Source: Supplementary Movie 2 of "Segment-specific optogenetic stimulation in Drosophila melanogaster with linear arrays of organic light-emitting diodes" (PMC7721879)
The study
The authors use organic light-emitting diodes (OLEDs) to switch sensory neurons on or off with light in third-instar Drosophila larvae, and film how the larvae move.

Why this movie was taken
It belongs to the first tests, with a large blue OLED (4 x 4 mm) rather than the narrow pixels used later. The larva is 5-40-GAL4 > UAS-CsChrimson: all sensory neurons carry CsChrimson, a light-gated channel that activates them. It is held in a water-filled PDMS channel on the OLED, dorsal side up, with an insect pin at about segments A5-A6. The OLED lies under the body from about A1-A2 backwards, to avoid lighting the visual system. The image is greyscale under infrared (850 nm) light, with no fluorescent marker; a 500 nm long-pass filter reduces OLED glare. Light pulses last 3 s, with 12 s breaks before the next higher intensity. On-screen text gives OLED periods, brightness and the authors' reading of the response. A title card comes first. Recording was at 25 Hz; playback speed and scale are not stated.

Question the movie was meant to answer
Does the larva's behaviour change when its sensory neurons are lit, and how does this depend on light intensity?

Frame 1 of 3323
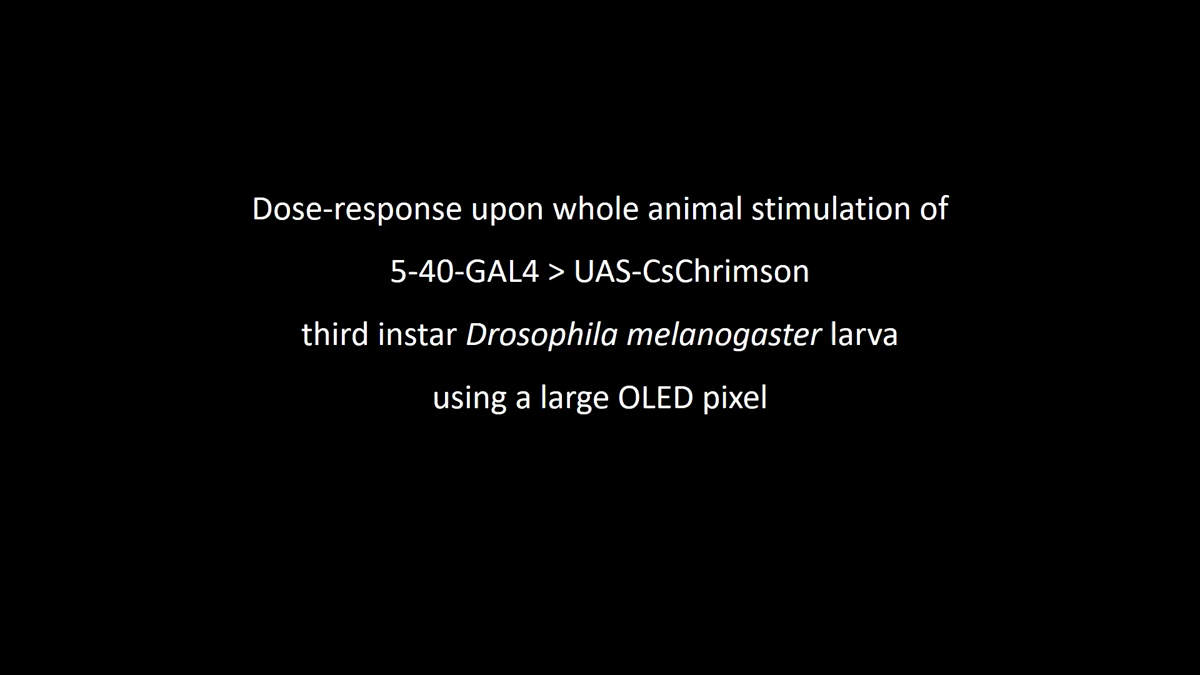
The system is the sensorimotor circuit of a third-instar *Drosophila* larva. From other work, crawling comes from waves of segmental muscle contraction, usually running tail to head, patterned by central circuits in the ventral nerve cord. In each segment, sensory neurons in the body wall report back to that cord: proprioceptors signal how far the segment has shortened, chordotonal organs sense vibration and touch, and class IV neurons detect harmful stimuli. This feedback speeds and shapes the waves, and can replace crawling with halting, turning or escape.

In this larva 5-40-GAL4 puts CsChrimson, a light-gated cation channel, into all these sensory neurons. Light should depolarise them together, sending the cord a mixed message that no natural touch would produce. CsChrimson is most sensitive to orange-red light but also opens in blue, so brighter pulses should recruit more channels and spikes. The open question is whether behaviour grows in steps, perhaps from a pause to sustained contraction. Despite the title's "whole animal", the OLED spares the head and thorax, which limits direct visual responses.

So far only the title card is shown, naming the genotype and the dose-response test; the larva's resting activity, the baseline for everything that follows, is not yet visible.

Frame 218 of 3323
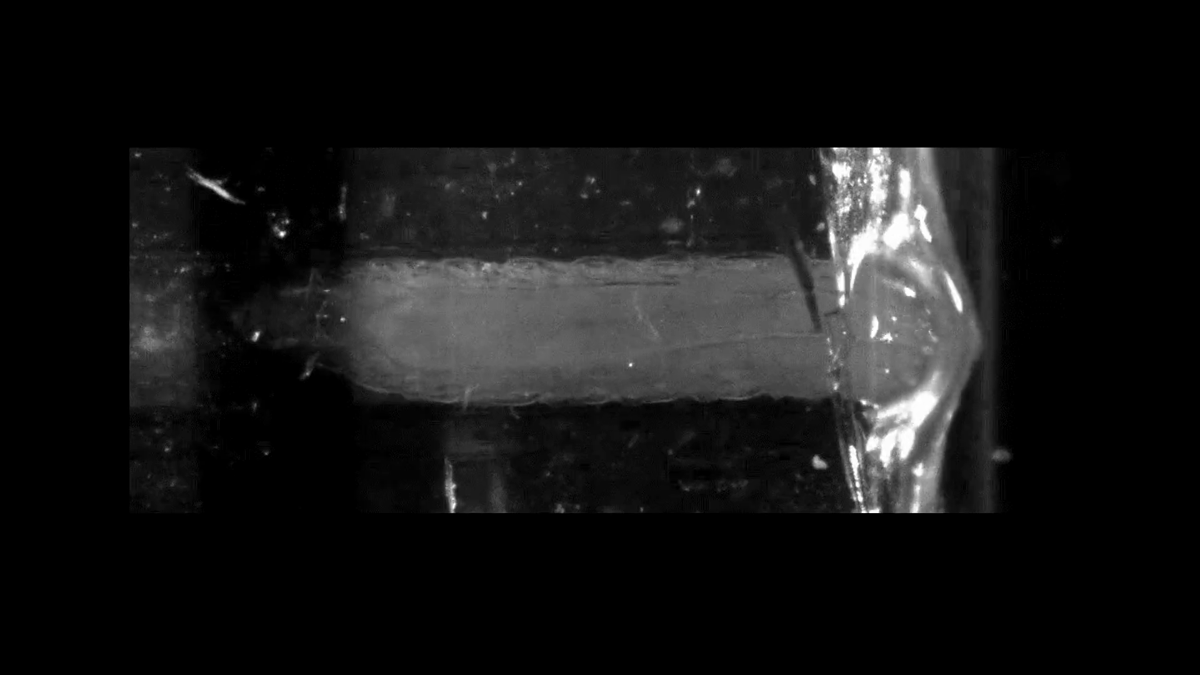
The larva's circuit should now be in its unstimulated state: the view has cut from the title card to the preparation, and no OLED label is present. The 850 nm illumination lies far beyond CsChrimson's useful absorption, so the camera can watch without opening the channel in the sensory neurons. The narrow head reaches out ahead of a trunk that fills the channel, and the tail bulges past the pin into the meniscus, so the body is extended rather than contracted. One view cannot tell whether this is rest, a head sweep or one phase of a crawling cycle.

This baseline is probably not silent. The pin wound and channel walls should already excite nociceptive and touch neurons, so light would add to ongoing input. Pinning also changes how behaviour can be read: contraction waves may run without carrying the animal forward, leaving segment shortening and head movement as the better measures of motor output. No light response can be judged yet.

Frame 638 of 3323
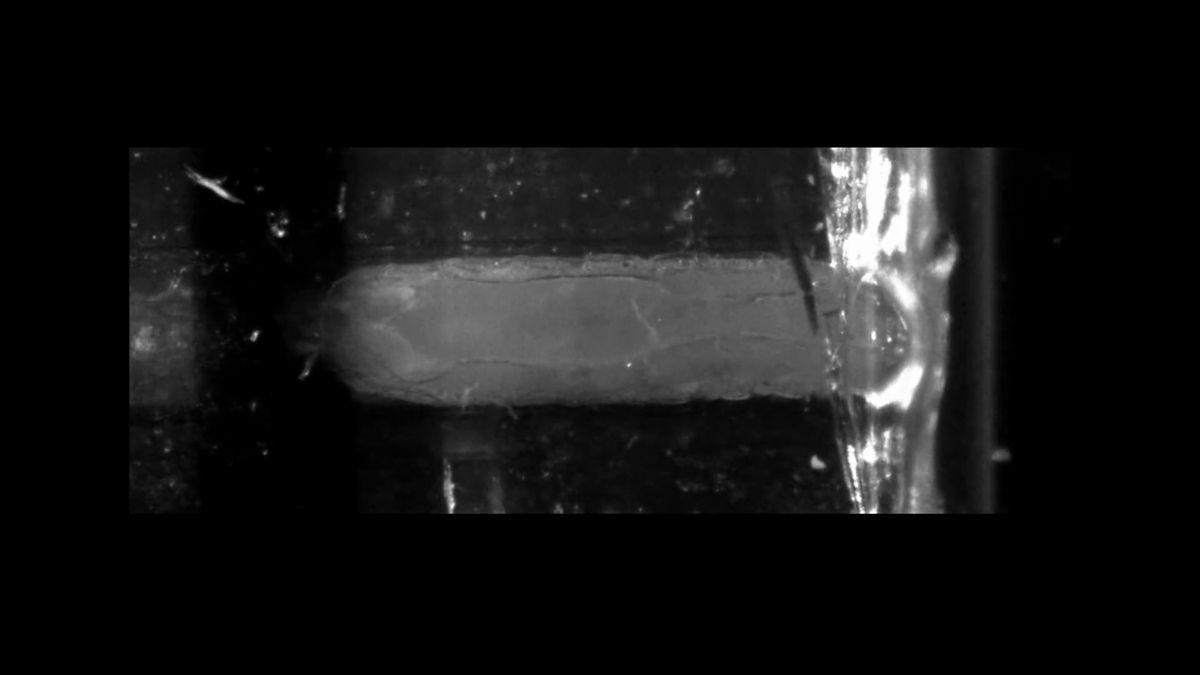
The larva crawls in place until light stops it. Before the pulse, three complete waves of body-wall wrinkling run from tail to head, each crossing most of the trunk in about 2 s, and the tail pulls in once per cycle, every 2.6–3.0 s. The head reaches out as the tail draws in and withdraws as the tail refills. In other work head and tail also move together in the 'piston' phase of each stride (PMC9199175). The cord is therefore producing regular forward peristalsis, although the pin prevents progress.

A fourth wave is crossing the mid-trunk, with the tail already refilled, when the 0.6 µW/mm² label appears (its 3 s span about 90 frames, so playback is about 30 frames/s). Within roughly half a second the wave stops short of the head. The tail pulls in and stays in for the whole pulse and for the first second of darkness, far longer than in any spontaneous cycle. The authors read this as full-body contraction. Neither end shortens beyond its range during crawling, so the stronger evidence is the arrested rhythm. Probably CsChrimson drives many sensory neurons at once, and the cord holds segments active instead of passing the wave on.

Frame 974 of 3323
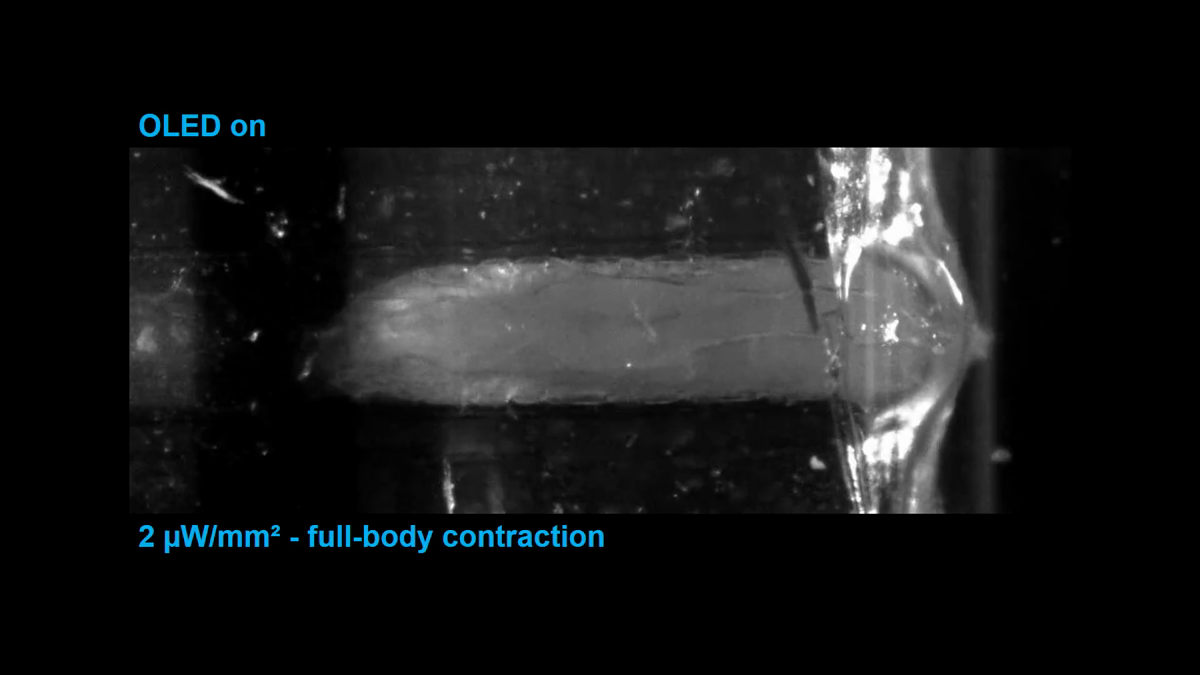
The larva resumes forward crawling in the dark, slowly, and a wave is in progress when the second pulse arrives. The trunk stays still for about 3 s after the first pulse; then a wave starts near the pin and takes about 4 s to cross the trunk, about twice as long as before any light. The tail re-extends and the narrow head reaches out and bends to one side. A second wave follows: the tail pulls in, then refills as wrinkling passes forward through the trunk.

That wave explains the current posture. The anterior trunk had already become tapered, bright and wrinkled and the head had already begun drawing back in darkness, as body-wall muscle gathered the cuticle, and the tail bulges because posterior segments relax behind the wave. Light at 2 µW/mm² has been on for at most about 0.2 s, so the label's 'full-body contraction' has not yet appeared.

The slow return of crawling suggests that even the weakest pulse left the cord less excitable or the animal less inclined to crawl, though the resumption shows that the arrest was reversible.

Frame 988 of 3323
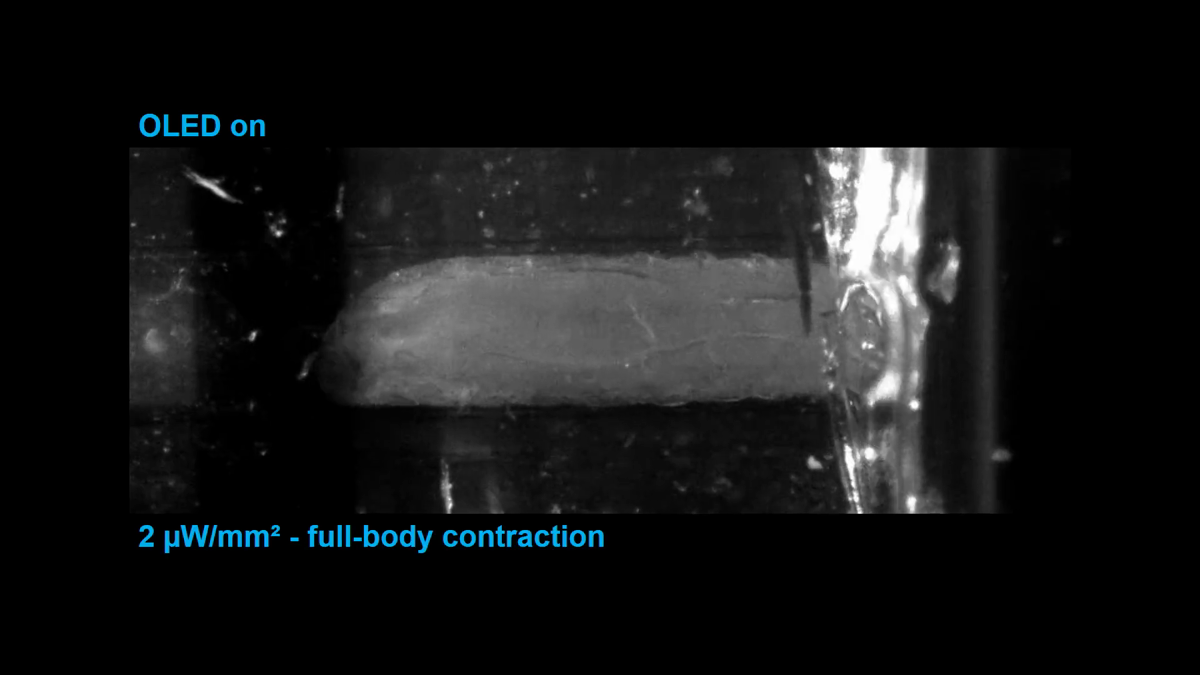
The larva now abandons its forward wave and shortens at both ends. With the light still on, the tail pulls in past the pin within about 0.4 s, further than in any spontaneous cycle, and the pin swings upright as the tissue holding it moves. The head stays withdrawn, while the anterior trunk changes from tapered and wrinkled to blunt and full, probably because the contracting tail drives haemolymph forward into it.

In the crawling cycle the tail pulls in as the head reaches out, after the wave has reached the front. Here the wave has not finished, and the head stays in as the tail collapses, so this is not simply the next stride. Posterior and anterior segments are active together, in place of the sequence the wave imposes. Probably CsChrimson excites sensory neurons in many segments at once, and the cord answers with motor drive along the whole trunk. The earlier drawing-in of the front belongs to the wave, so it is not evidence that light recruits the front first.

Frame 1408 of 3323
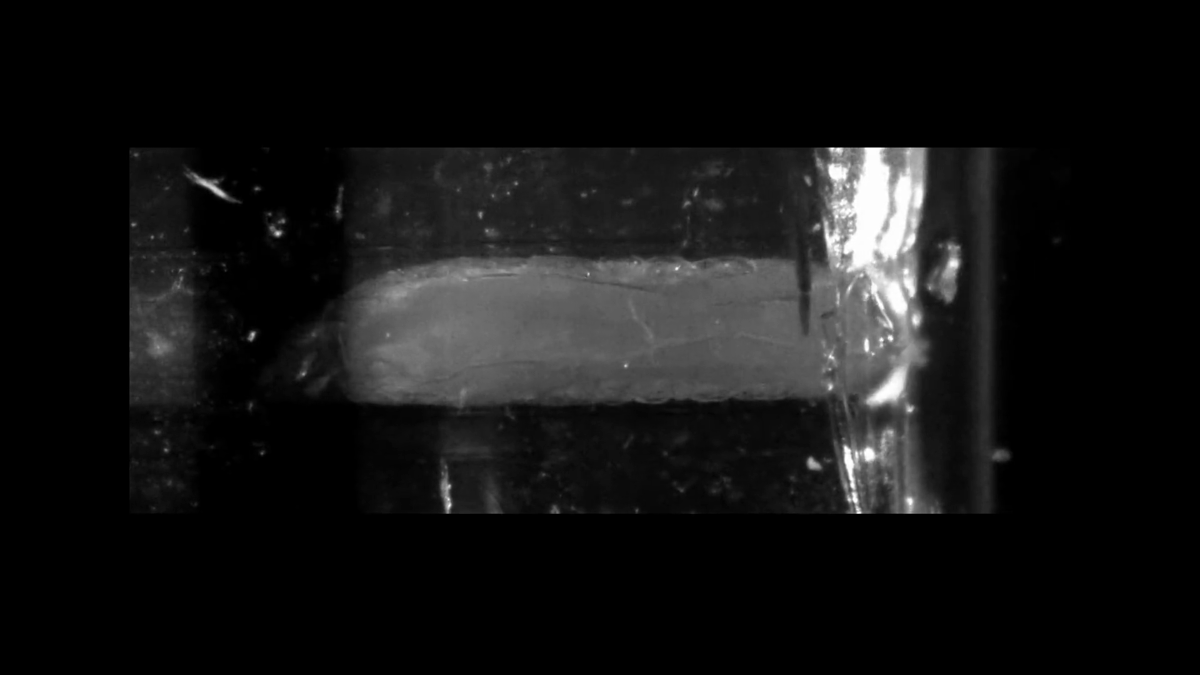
The larva holds its contraction to the end of the second pulse, then recovers slowly in the dark. With the light still on, the head disappears into a rounded front and the tail retracts further past the pin, so the response builds during stimulation rather than fading. No wave crosses the trunk.

After the light goes off, the tail starts to refill within a second or two, while the head stays tucked in and the trunk is almost motionless. A narrow, sideways-bent head comes out only after 9–10 s. At about 10.5 s a slow band of shortening appears near the pin and starts forward, the first sign that crawling is returning. In cultured cells Chrimson closes in about 25 ms (PMC5931537), so the delay probably reflects lasting activity in the cord, or suppressed crawling, rather than open channels. Fatigue or continuing pin input could contribute.

The pause is about three times longer than after the first pulse, which may reflect the brighter light, although the repetition could also matter.

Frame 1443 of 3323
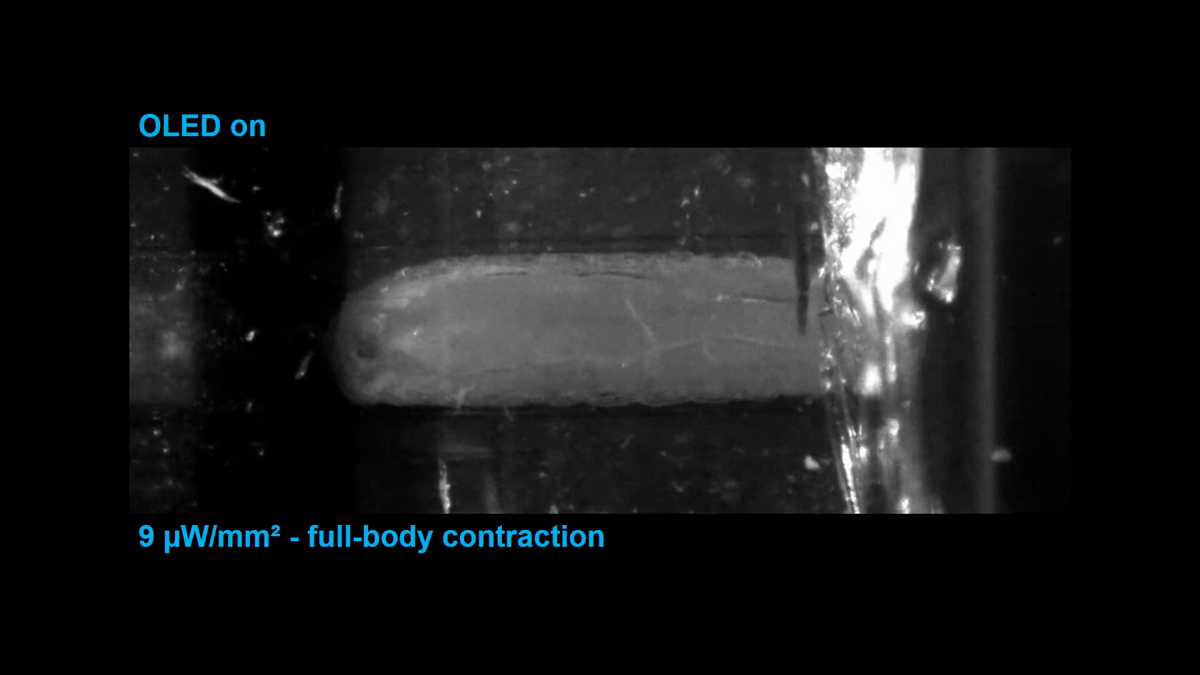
The larva now contracts from both ends almost together, cutting short the crawling wave it had just begun. Before the pulse the bent head reaches forward, the tail is full beyond the pin, and a slow band of shortening has moved from the pin into the mid-trunk. Within about six frames of the 9 µW/mm² label, roughly 0.2 s, the head is drawing back as the tail shortens. Six frames later the head is tucked into a rounded front and the tail has pulled in further. The wave does not continue forward.

CsChrimson is in sensory neurons, not muscle, so this shortening probably runs through the cord, with motor neurons in many segments driven at once. Head withdrawal ahead of the OLED suggests that the drive spreads beyond the lit segments. Because head reach and tail fullness normally alternate during crawling, their simultaneous loss is good evidence for a different motor state. The delay is similar to that at 2 µW/mm², so brightness has not visibly sped the response. Native blue-light sensing could also contribute, which only a larva lacking functional CsChrimson would exclude.

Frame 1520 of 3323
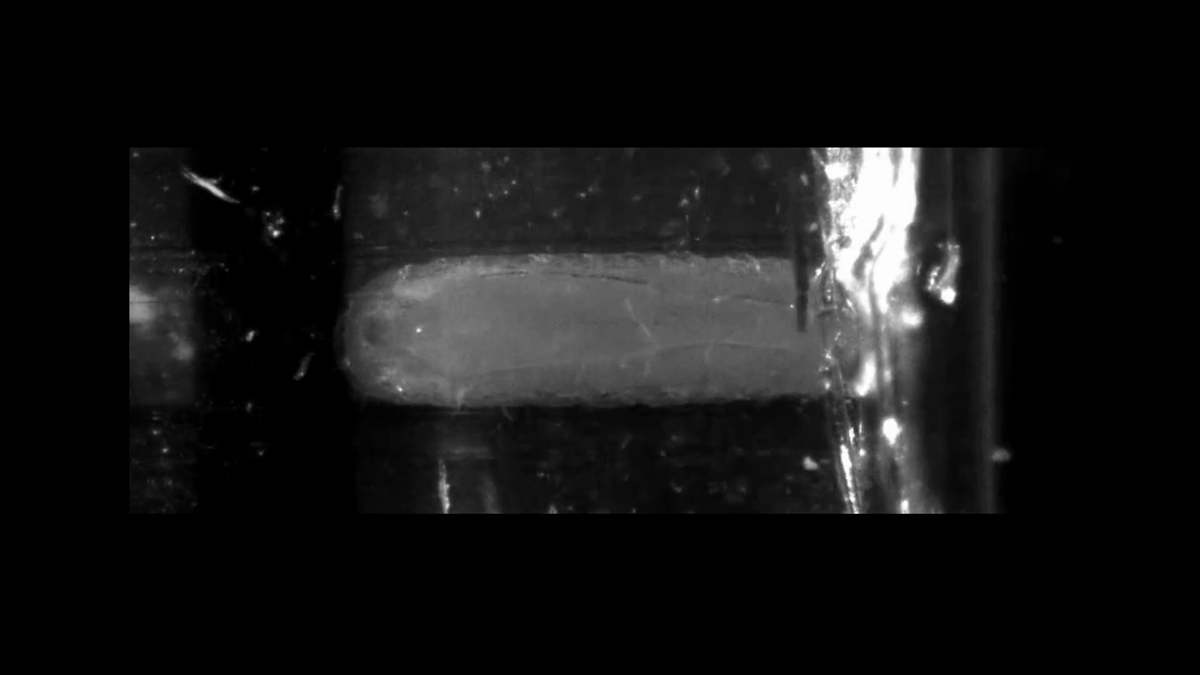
The larva now holds its contraction as a steady state. Almost all of the shortening was over early in the pulse, and from then until the label disappears the head stays tucked into a blunt, rounded front and the tail stays drawn in by the pin. Only small shifts continue in the infolded front, so the muscles are probably still active there rather than locked. No contraction wave runs along the trunk and the head makes no exploratory reach.

A held posture suggests that CsChrimson keeps the sensory neurons firing for the whole pulse, and that the cord turns this into tonic drive to many segments, with little sign of adaptation over about 3 s. Opposing muscle groups shortening together around incompressible haemolymph would explain the stiff, stout shape. Spontaneous crawling is overridden: the wave that was moving through the posterior trunk before the pulse neither finishes nor restarts.

The light has just gone off and the larva has not yet relaxed, but at most about 0.2 s has passed, too little to show lasting activity in the cord.

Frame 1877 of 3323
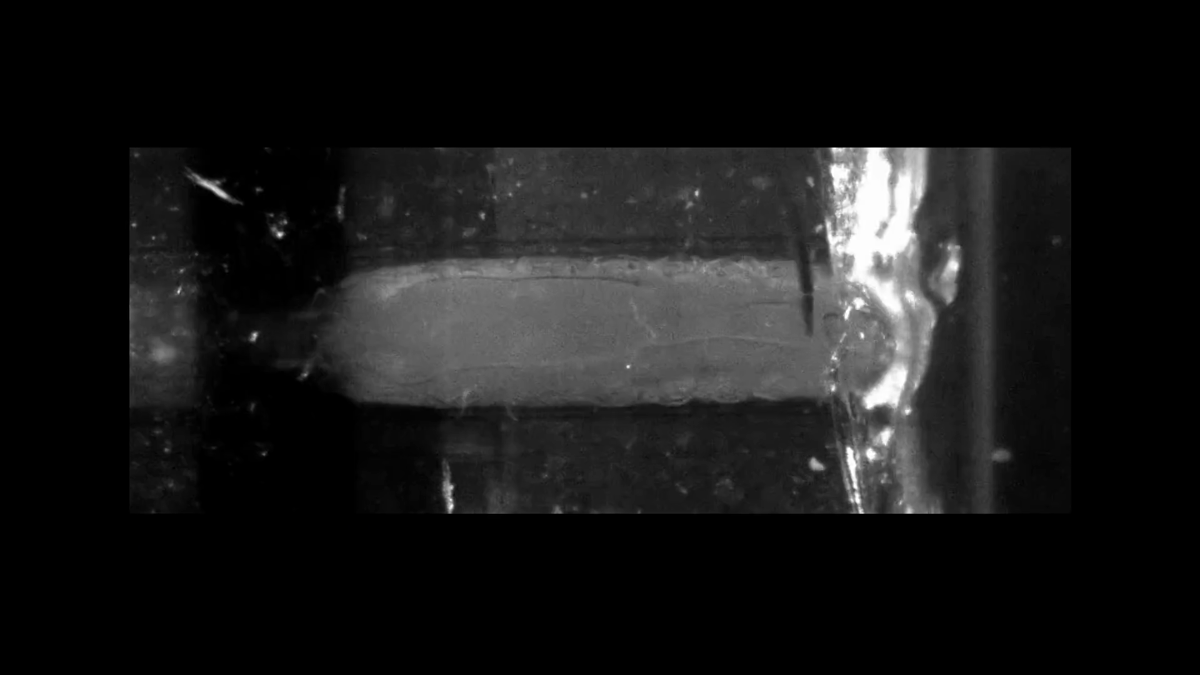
The larva stays contracted well after the light ends, then relaxes and resumes forward crawling. The head remains tucked in for about 7 s while the tail only slightly refills; a narrow head then emerges. At about 7.5 s a wave of wrinkling starts near the pin and runs to the head in roughly 3 s, still slower than before any stimulation. The tail swells far past the pin behind it, exposing its pointed tip. This repeats the slow recovery seen after the second pulse, so delayed return of crawling now looks like part of the response. Probably lingering activity in the cord, or suppressed crawling, outlasts sensory firing, since CsChrimson should close much sooner.

Once the wave has reached the front, the tail draws partly back in while the head reaches further forward. That is the order seen in the original crawling cycle, so it is best read as the start of the next stride. The tail pull began before any light: the chamber is still dark as the tip withdraws. The faint haze in the current frame is OLED glare just beginning, ahead of its label.

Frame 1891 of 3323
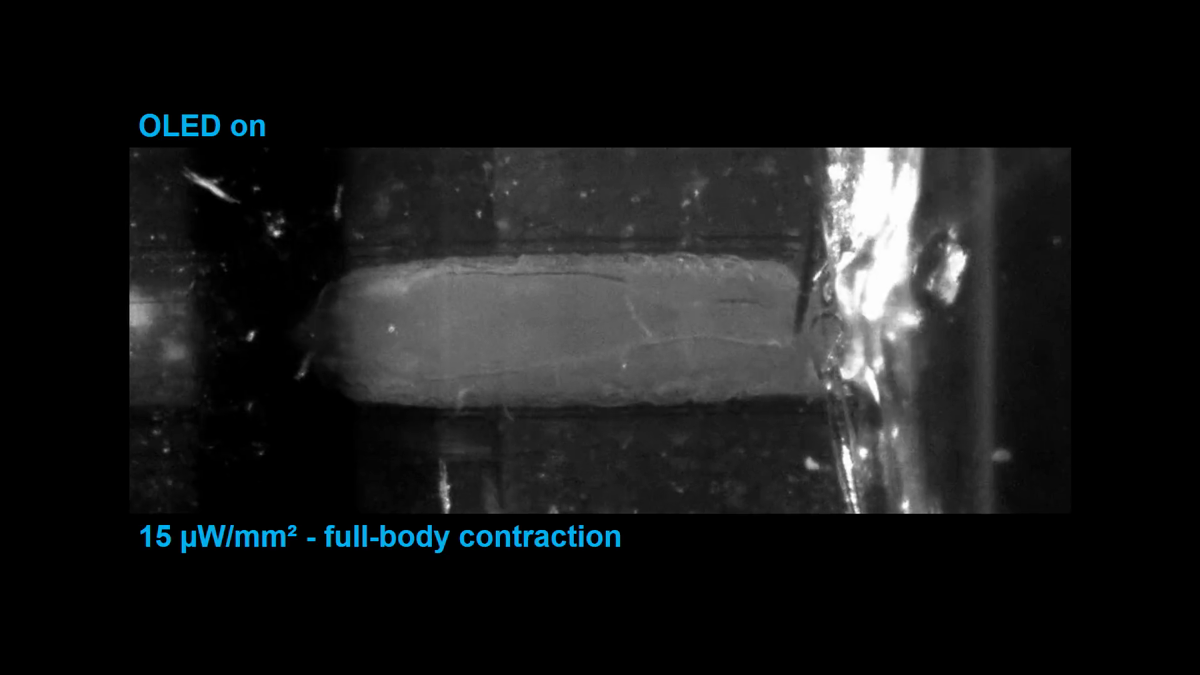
The larva again contracts from both ends, now at 15 µW/mm², and most of the movement is over within about 0.4 s of the light. The partial tail pull already under way as the next stride becomes a full collapse: the tail disappears from its bulge into the meniscus and drags the pin tip headward. The head, which in a normal stride would keep reaching out at this point, withdraws instead. Over the following frames the shortening creeps slightly further and the front becomes blunter, as expected if contraction pushes haemolymph forward.

CsChrimson probably depolarises the sensory neurons together, and the cord recruits both ends at once rather than completing the wave. The reversal of head movement separates the light response from the stride it interrupted, even though the tail moves the same way in both. The head is less deeply tucked than at 9 µW/mm², perhaps because it was reaching when light arrived or because repeated pulses have changed the response. The speed is similar, so neither measure rises simply with brightness.

